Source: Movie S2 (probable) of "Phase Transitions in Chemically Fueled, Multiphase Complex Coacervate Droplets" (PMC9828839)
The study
A cell-free model of membraneless organelles. A short peptide is mixed with two polyanions, poly-U RNA (pU) and polystyrene sulfonate (pSS). A carbodiimide fuel converts the peptide to an activated form with higher affinity for the polyanions; this hydrolyses back with a half-life of about 45 s. The authors test how this reaction cycle affects phase separation and droplet organisation.

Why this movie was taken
A microfluidic setup mixes all ingredients and entraps them in a water droplet of about 40 µm, so they can be imaged from fuel addition onwards. Fuel is probably 50 mM, with 15 mM peptide, 5 mM pU and 5 mM pSS, pH 5.3. Red is Cy5-pSS; green is Cy3-A15 bound to pU; grey is probably transmitted light. Single view, confocal. The printed clock runs from 0.0 to 39.0 min over 66 frames. Scale bar 5 µm.

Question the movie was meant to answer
Do pSS and pU form separate phases after fueling, and when, where and for how long is each seen?

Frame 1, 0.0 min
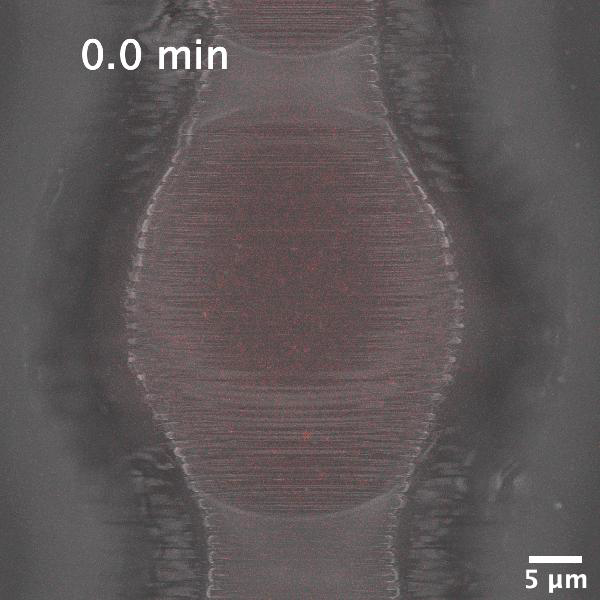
A water droplet held in a microfluidic trap serves here as a cell-sized test tube, sealed by the surrounding oil and about 30 by 40 µm across. It encloses a short peptide, two competing polyanions (pU RNA and pSS) and carbodiimide fuel. Fuel activates the peptide, as carbodiimides do in related systems by removing carboxylate negative charge, so it binds polyanions more strongly and can condense them into coacervate droplets. Hydrolysis undoes this with a half-life of about 45 s, so strong binding lasts only while fuel keeps regenerating activated peptide. In cells, enzymes similarly tune the affinities that assemble and dissolve membraneless organelles. The experiment asks whether pSS and pU condense together or demix into separate phases, and how that arrangement changes as fuel runs out.

At this first time point the polyanions appear largely dissolved. Cy5-pSS gives a weak, grainy signal throughout the droplet, and Cy3-A15, which reports pU, shows no distinct phase of its own. A few brighter specks, the clearest near the lower end, could be the first small coacervates, but they are barely above noise. The fine transmitted-light stripes are probably scan or motion artefacts, not internal phases. The clock may also start slightly after mixing, so early nucleation cannot be excluded.

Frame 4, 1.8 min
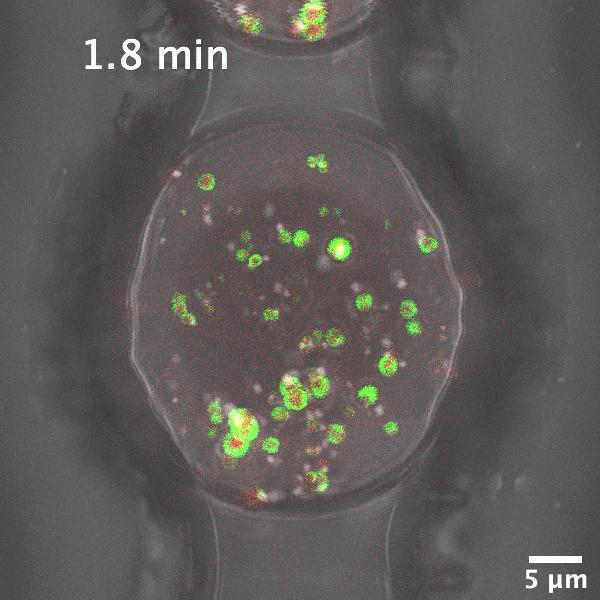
Activated peptide is now accumulating faster than it hydrolyses, and both polyanions condense within two minutes. pSS seems to go first: by 0.6 min the water droplet holds many submicron coacervates, most carrying Cy5-pSS and only a few with Cy3-A15. By 1.2 min pU has joined them and already gives the stronger signal in the larger ones. pSS probably needs less activated peptide because its sulfonates bind peptide more strongly: for closely related peptides, even the unactivated form binds pSS with a dissociation constant near 0.1 mM (PMC10582082), against about 3 mM for pU (PMC7560875). Weak early Cy3 signal could still exaggerate the delay.

The two polyanions share coacervates but are starting to demix. Several larger ones, now about 2 µm across, have a pSS-enriched centre inside a pU-rich rim, while small ones still look mixed. A pU phase would coat pSS if its interface with water costs less energy. The coacervates are larger, yet this optical section still holds about 50 of them, much as at 1.2 min, so continued uptake of polymer probably contributes strongly. Some touch in lobed clusters, so collision and fusion are probably beginning alongside it.

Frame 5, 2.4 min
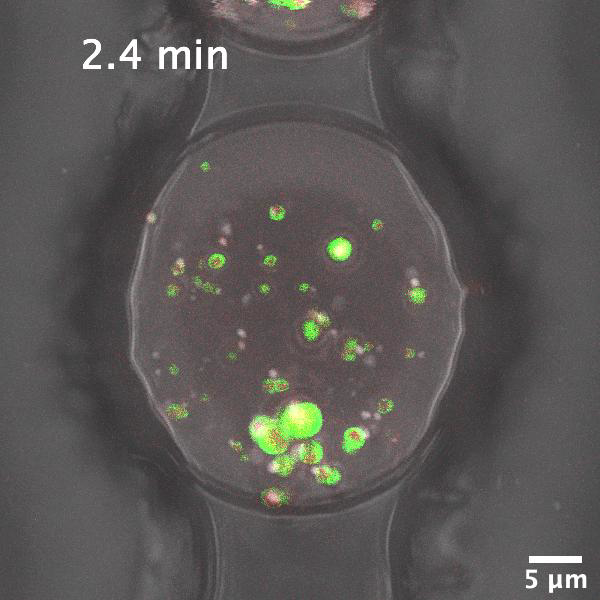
Coarsening now seems to outpace new condensation. The coacervates in this section are fewer, and near the lower end they have gathered into a cluster whose largest member is about 4 µm across, up from 2-3 µm. Fusion is the likely main route: an isolated coacervate in the upper half stayed in place and barely grew, which argues against rapid uptake of polymer everywhere. The fusions themselves fall between frames, and movement through the focal plane also changes the count. Internal flow or settling may have brought the coacervates together.

The pSS-in-pU arrangement persists: several coacervates keep a pSS-enriched centre, often off-centre, inside a pU-rich shell. Touching coacervates round up and merge on contact only if their material is fluid, so the lobed neighbours are either mid-fusion or merely overlapping in depth. The largest one looks mainly pU-rich, but its pale interior is partly transmitted light focused by the coacervate, so it cannot be read as mixing of the two polyanions.

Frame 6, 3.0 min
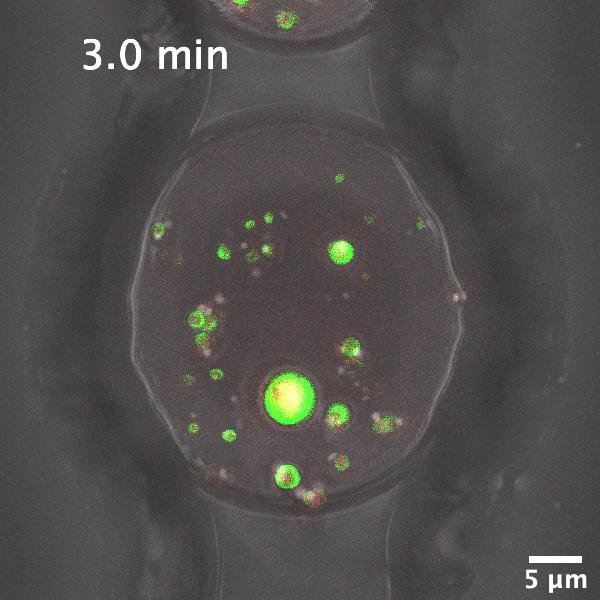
Fusion now appears to be turning the cluster near the lower end into a single coacervate. Where a 4 µm coacervate and its lobed, pSS-bearing neighbours sat 0.6 min ago, there is one smooth sphere about 4.7 µm across. Its extra volume is roughly what those neighbours held, and the isolated coacervate in the upper half again stayed near 2.2 µm, so merging explains the growth better than uptake. The merger itself fell between frames, and some smaller neighbours may simply have left the focal plane. Relaxing to a sphere this quickly indicates that the activated-peptide complex is still liquid, and it favours fusion over mere overlap for the earlier lobes.

The two polyanions remain demixed. The fused coacervate carries a pSS-enriched patch off-centre, probably inherited from a neighbour; once pU surrounds a pSS core, surface tension need not centre it. A smaller coacervate below shows a clearer pSS core inside a pU shell.

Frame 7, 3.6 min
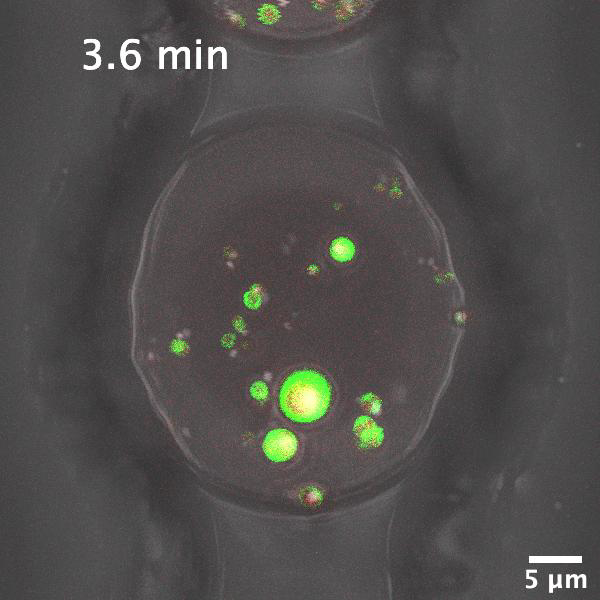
Coarsening continues while the pU-rich phase stays condensed, so fuel is evidently still replacing the activated peptide lost to hydrolysis. The largest coacervate gained little (about 4.7 to 4.9 µm), and the isolated one in the upper half is again almost unchanged, so uptake of dissolved polymer is now slow. Beside the largest sits a 3.3 µm coacervate, where the nearest candidate before was about 2.3 µm. That is nearly a threefold volume gain, more than its small visible neighbours could supply, so it probably merged with material from other depths or drifted into focus whole. On the other side, two coacervates press together in a lobed pair, either early in fusion or overlapping in depth.

Demixing persists. In the largest coacervate the pSS-enriched patch has shifted from the upper left toward the lower side, still inside pU. This fits a pSS domain moving within a liquid, although rotation of the whole coacervate would look the same. Small coacervates have changed places, so flow or diffusion keeps bringing new partners together.

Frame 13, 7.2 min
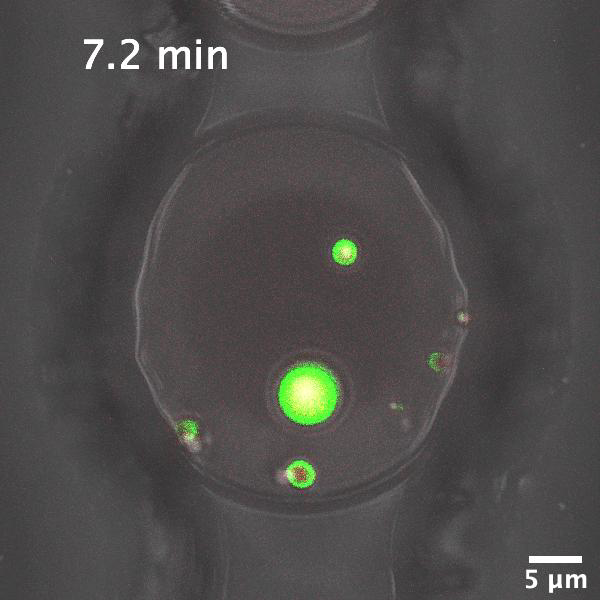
Coarsening now concentrates most of the visible condensed material in one dominant coacervate, which grows in a step rather than steadily. It stays near 5 µm until 4.8 min, is about 5.6 µm at 5.4 min, and then barely changes. The 3.4 µm neighbour and its smaller companion vanish in that same step, and together they hold about the volume gained, so fusion is the likely cause. The isolated coacervate stays near 2.3 µm, so neither net uptake nor Ostwald ripening is obvious there. Small coacervates thin out late, probably through merging or leaving the focal plane, though some dissolution is possible.

Right after the step, the dominant coacervate has an off-centre pSS-rich patch, but by 6.0 min none is distinct; focused transmitted light may hide it, so mixing is not shown. Demixing clearly persists near the lower end, where a 2.6 µm coacervate has a pSS core inside a pU shell. The 3.6 min since the last note spans about five half-lives, so intact coacervates imply continuing fuel turnover.

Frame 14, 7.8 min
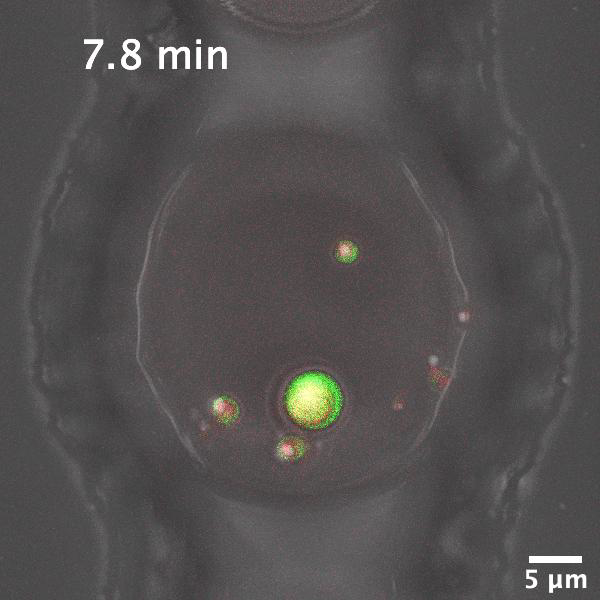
Every coacervate abruptly loses most or much of its pU signal in this one interval while pSS stays condensed, but the biology behind it is uncertain. Cy3-A15 falls about threefold in the isolated coacervate of the upper half and clearly in the dominant one, leaving pSS-rich parts more prominent. Cy5-pSS does not fall with it. The trap walls sharpen and the water droplet's ends blur, so the focal plane has shifted, but defocus alone should dim both polyanions. A change in Cy3 detection made with the refocus would explain so sudden and general a drop. If pU is really leaving, falling activated peptide would be a natural cause, with pU, probably the weaker binder, released first.

The dominant coacervate keeps a strong pU rim but measures only about 5.4 µm across, a decrease too small to show dissolution. Inside it, a broad off-centre domain now has a pSS-enriched border against a pU crescent, supporting hidden demixing rather than mixing at 7.2 min. The coacervate below has moved about 2.5 µm closer without fusing, and a roughly 2.5 µm one lies inward of the left edge, probably carried by internal flow or brought into focus.

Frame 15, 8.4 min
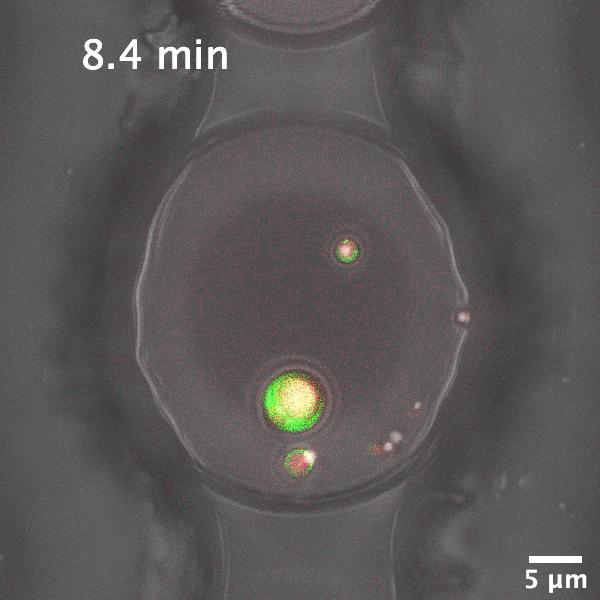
The condensed pU phase is still there but its Cy3-A15 signal has not come back. The focal plane has returned, with the trap walls and the water droplet's ends looking as they did at 7.2 min, yet Cy3 stays at the lower level in every coacervate while Cy5-pSS is undiminished. The focal shift therefore does not explain the dimming at 7.8 min. A lasting change in Cy3 detection is the likeliest reason, because all coacervates dropped together and none shrank with it; a rapid loss of part of the pU, or of its probe, remains possible. The dominant coacervate has not shrunk, measuring about 5.6 µm against 5.4 before, within error, and thin pU rims remain on the isolated coacervate in the upper half and on the one near the lower end. Activated peptide evidently remains sufficient to keep both phases condensed.

Demixing is now clearest in the lower coacervate, where a pSS-rich core sits inside a pU rim. In the dominant one, the pU crescent has swapped sides, so the interior rearranged or the whole sphere rotated while moving about 2 µm leftward. The 2.5 µm coacervate inward of the left edge is gone. Fusion would enlarge the dominant one by only about 0.2 µm, so merging fits, but it may simply have drifted out of focus.

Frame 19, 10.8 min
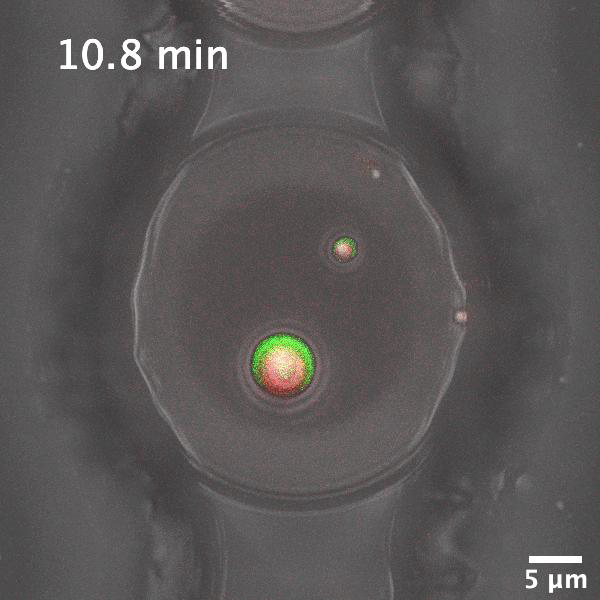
The two condensed phases are separating more clearly inside the dominant coacervate, while activated peptide still holds both together. Its broad pSS-rich domain now reaches or nearly reaches one edge, with pU as a crescent on the other side and little Cy3-A15 along the pSS edge. This looks more like partial wetting than full engulfment, so the earlier core-in-shell description may have been too simple, although a tilted view of an off-centre core could look similar. The domain turns from the right side to the lower edge without breaking up, consistent with rotation or a mobile liquid domain. Cy3-A15 in the dominant coacervate fades by about a third while its Cy5-pSS barely changes, so either pU is beginning to leave or the probe is bleaching or unbinding.

The dominant coacervate changes little in size, from about 5.6 to 5.75 µm, as its 2.7 µm lower neighbour disappears at 9.6 min. Fusion would add only about 0.2 µm, so it is plausible but unproven; a faint, unfocused coacervate to the right at 9.6 min could be that neighbour drifting away. The isolated coacervate changes little, near 2.1-2.3 µm, so dissolution is not evident; smaller ones appear in shifting places, probably carried by internal flow.

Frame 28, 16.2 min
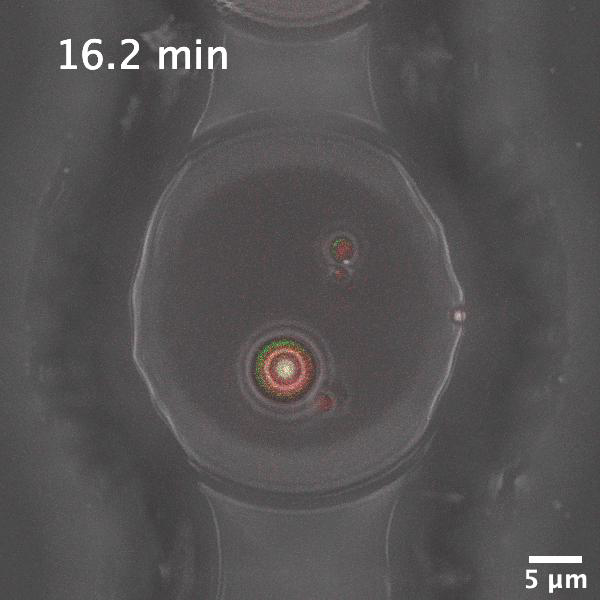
The coacervates may now be losing pU while pSS stays condensed, though the movie does not prove it. Cy3-A15 fades smoothly, by about three quarters in the dominant coacervate, leaving a thinner, dimmer crescent, and likewise in the isolated one, where pSS now dominates. Cy5-pSS falls by only about a fifth. If real, this fits fuel running down: less activated peptide would release pU first if it binds more weakly. However, both keep nearly the same size (about 5.7 and 2.1 µm), so large-scale dissolution is not shown. Bleaching or loss of the probe from pU could give the same steady fade; focal drift is less likely, because it should dim both labels. Over seven half-lives passed, so some fuel turnover evidently continues.

The two phases remain demixed. The pU crescent moves from the top to the right, then toward the upper left, as expected for a mobile domain or a rotating sphere. The new concentric rings are mainly optical, not extra layers. Small coacervates with pSS but little detectable Cy3 come near both larger ones; none is seen fusing.

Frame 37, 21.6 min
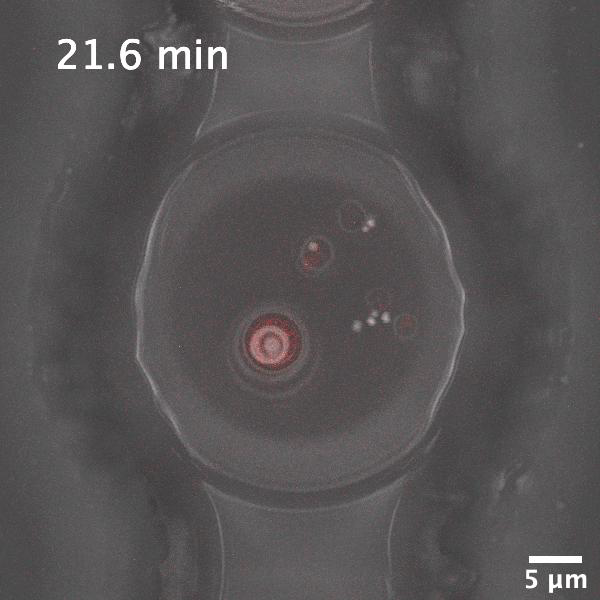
The condensed pU phase drops below detection while the pSS phase persists. Cy3-A15 is already thinner at 16.8 min, almost absent from the dominant coacervate by 17.4 min, and reduced to a speck in the isolated one at 18.0 min. The last step is no faster than those before it, so this is the end of the long steady fade rather than a separate event. Falling activated peptide may free pU, the weaker competitor, first; bleaching, or Cy3-A15 leaving pU, could end the same way, and a weak remnant could stay hidden below the detection limit. Cy5-pSS remains clear in the dominant coacervate, losing only about a quarter, so a focal shift is a poor explanation.

The dominant coacervate shrinks only slightly at most, from about 5.6 to 5.4 µm, near measurement error. More than seven half-lives passed, but surviving pSS no longer proves fuel turnover, because unactivated peptide may hold pSS by itself; in a closely related system it binds pSS with a dissociation constant near 0.1 mM (PMC10582082).

At 18.0 min the isolated coacervate, parked in one place since 1.8 min, starts to move, and the dominant one also shifts by about 2 µm. Internal flow or loss of an attachment could release them. The isolated one then shows its pSS pushed to one side of a wider faint outline, so its outer layer may be coming away, but defocus could look the same.

Several small coacervates show faint outlines and weak Cy5, from partial dissolution or defocus. Bright transmitted-light specks beside them could be focused light or dense particles; their identity is unresolved.

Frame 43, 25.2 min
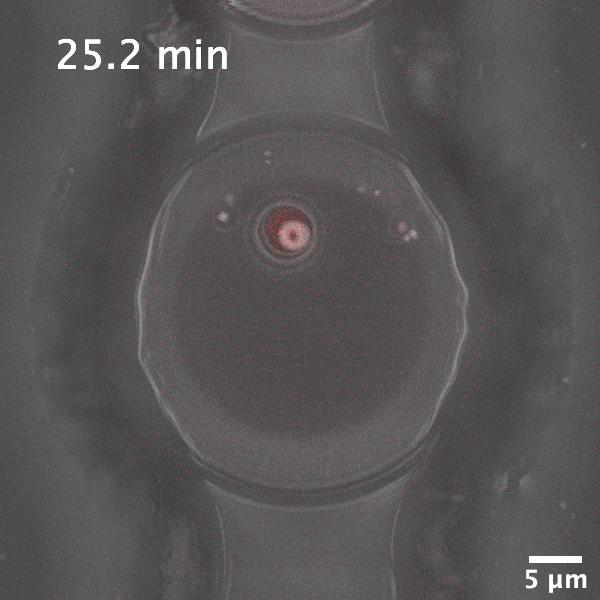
The condensed pSS phase is probably starting to dissolve. The small coacervates fade first: their faint Cy5-bearing outlines, including what is probably the long-isolated one, are visible until 22.8 min and largely gone by 24.0 min, leaving bright specks with little Cy5. That need not mean they began earlier; in related coacervates followed in microfluidic droplets, all sizes started to shrink together (PMC9400878), and small ones would simply reach the detection limit sooner. Some may also have drifted out of focus. No Cy3-A15 is detectable, but at this sensitivity a weak pU remnant would not show. The specks outlast the outlines, which favours small dense remnants over purely focused light, but does not settle it.

The dominant coacervate remains condensed and Cy5-positive, shrinking from about 5.4 to 4.5-5 µm, with its Cy5 about a tenth weaker. Its pale off-centre disc shifts from frame to frame; it could be focused transmitted light or a vacuole of dilute solution, which pSS droplets of this kind can form while dissolving (PMC10582082). Without Cy3 it cannot be called a pU domain.

Internal flow carries the dominant coacervate about 12 µm toward the upper end by 24.0 min, fastest around 23 min, and the small ones move the same way. No fusion is evident.

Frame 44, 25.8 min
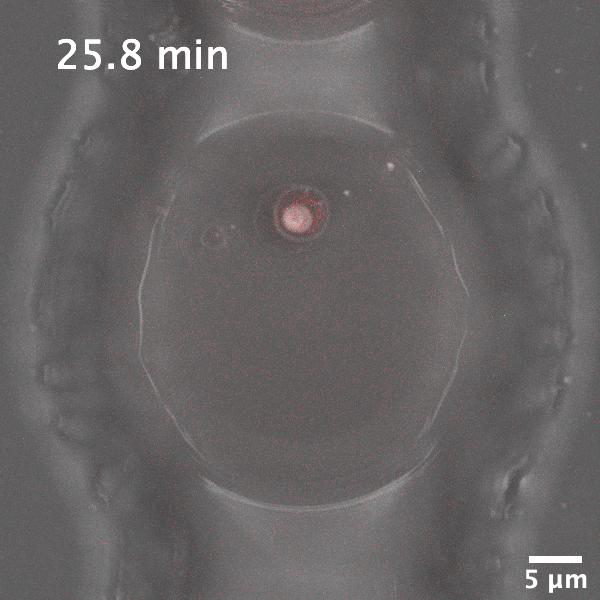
The dominant coacervate keeps its pSS condensed with little measurable change. Its Cy5 looks patchier but has fallen by less than a tenth, so loosening of the remaining complex is not shown, and at about 4.3-5 µm across neither is shrinkage. The trap edges show that the focal plane shifted, which could itself alter the Cy5 pattern. Cy3-A15 stays undetectable, so pU has not visibly re-condensed.

The focal shift also brings back a faint, roughly 2.5 µm outline with weak Cy5 to the left of the dominant coacervate. This softens the 25.2 min reading: some small coacervates had probably left focus rather than dissolved, although this one appears depleted of pSS.

The pale disc inside the dominant coacervate stays near 3 µm but moves to the other side and loses its dark centre. Its stable size fits an internal vacuole, while its changing pattern shows that optics still contribute. Flow carries the coacervate about 2 µm and redistributes the specks, with no fusion evident.

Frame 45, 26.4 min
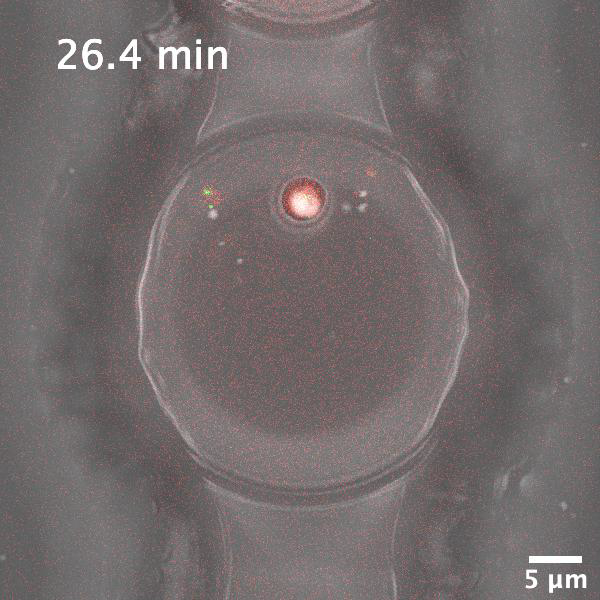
The dominant coacervate still holds condensed pSS, so the patchy Cy5 at 25.8 min was probably not a sign of loosening. Its Cy5 now looks strong in a sharp sphere about 4 µm across. That gain is not new condensation: Cy5 in the coacervate doubles just as background speckle rises severalfold, even outside the water droplet, so detection sensitivity or display scaling was evidently raised along with a refocus. The apparent shrinkage is equally uncertain.

Some pU, or at least its probe, has persisted below the earlier detection limit. Two small Cy3-A15 spots lie with diffuse Cy5 in a loose patch to the left, possibly the depleted coacervate seen before, and the dominant coacervate itself carries a trace of Cy3. Its earlier invisibility therefore reflected sensitivity as well as any loss. Release of most pU still fits, but the movie cannot put a number on it. Re-condensation without added fuel is unlikely.

The pale disc brightens and shifts with focus, favouring focused light over a vacuole. Flow carries the coacervate about 1.5 µm toward the upper end.

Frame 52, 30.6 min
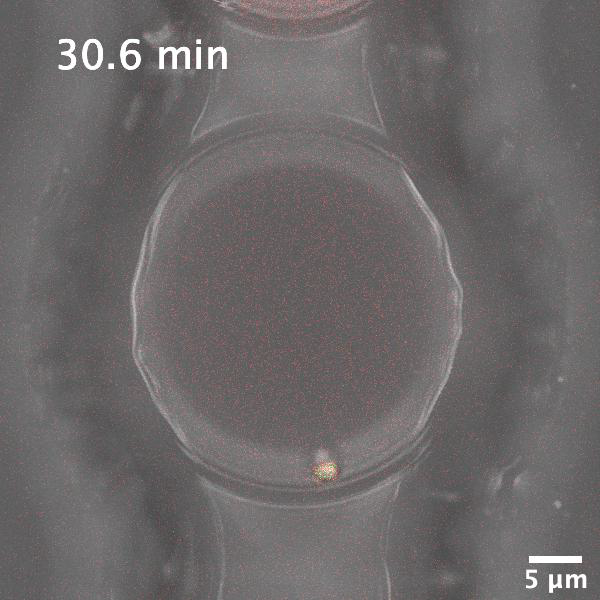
The last large coacervate is now probably dissolving. Its fluorescent body shrinks steadily, from about 4 µm at 26.4 min to 3 µm at 28.8 and 2.4 µm at 30.6, implying a loss of roughly three quarters to four fifths of its volume. Cy5-pSS weakens as well, but background speckle also halves around 28 min, so part of that is lower sensitivity. This fits falling activated peptide releasing pSS into solution, though defocus may exaggerate the loss: a faint, larger ring accompanies it until 30.0 min and could be optics or a depleted margin.

The remnant carries Cy3-A15 intermingled with Cy5, without a resolved core or crescent. Cy3 roughly doubles in strength while the body shrinks and Cy5 falls, so remaining pU, or its probe, is evidently retained and concentrated relative to pSS. The shrinking volume outweighs the brightening, so fresh pU uptake is not needed. The two phases may have remixed; in another recording from this study, a pSS core that had lost its pU shell also ends with both labels spread through it. Weak signal prevents a firm choice.

The coacervate reaches the upper end at 28.2 min, then reverses and travels about 32 µm to the lower end by 30.6 min, increasingly fast, so flow probably carries it. A pale body beside it remains unidentified.

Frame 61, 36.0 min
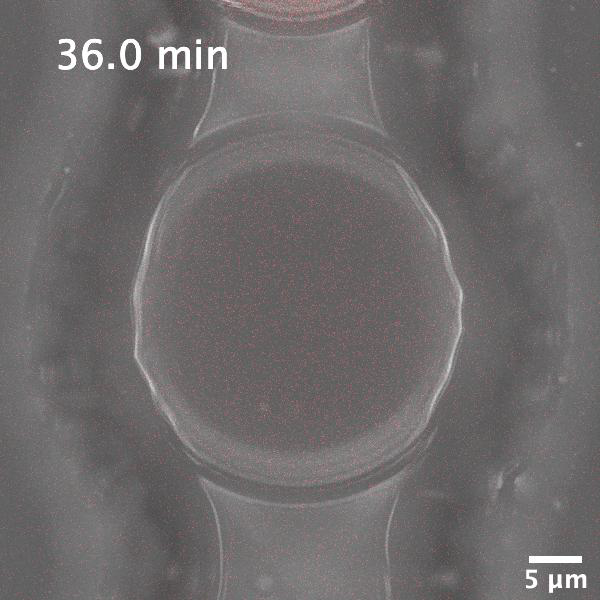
The water droplet now holds no large condensed phase of either polyanion in view. The last coacervate loses its filled look between 30.6 and 31.2 min, becoming a faint, speckled patch about 2 µm wide, and by 31.8 min it is gone. If fuel is exhausted, these 5.4 min, about seven half-lives, would leave under 1% of the activated peptide, so dissolution is the likely cause. Flow out of focus remains possible for a body this mobile.

Cy3-A15 stays visible in that final patch alongside weak Cy5, so pU or its probe lasted about as long as pSS here. That argues against a simple order in which all pU leaves first. Small Cy3 patches and spots flicker in the upper half at 33.0 min, at both ends at 33.6 min and near the middle at 35.4 min, where one loose patch also carries some Cy5; these are possibly undissolved remnants drifting through the focal plane. The diffuse Cy5 does not visibly rise, as expected when so small a coacervate empties into so large a volume.

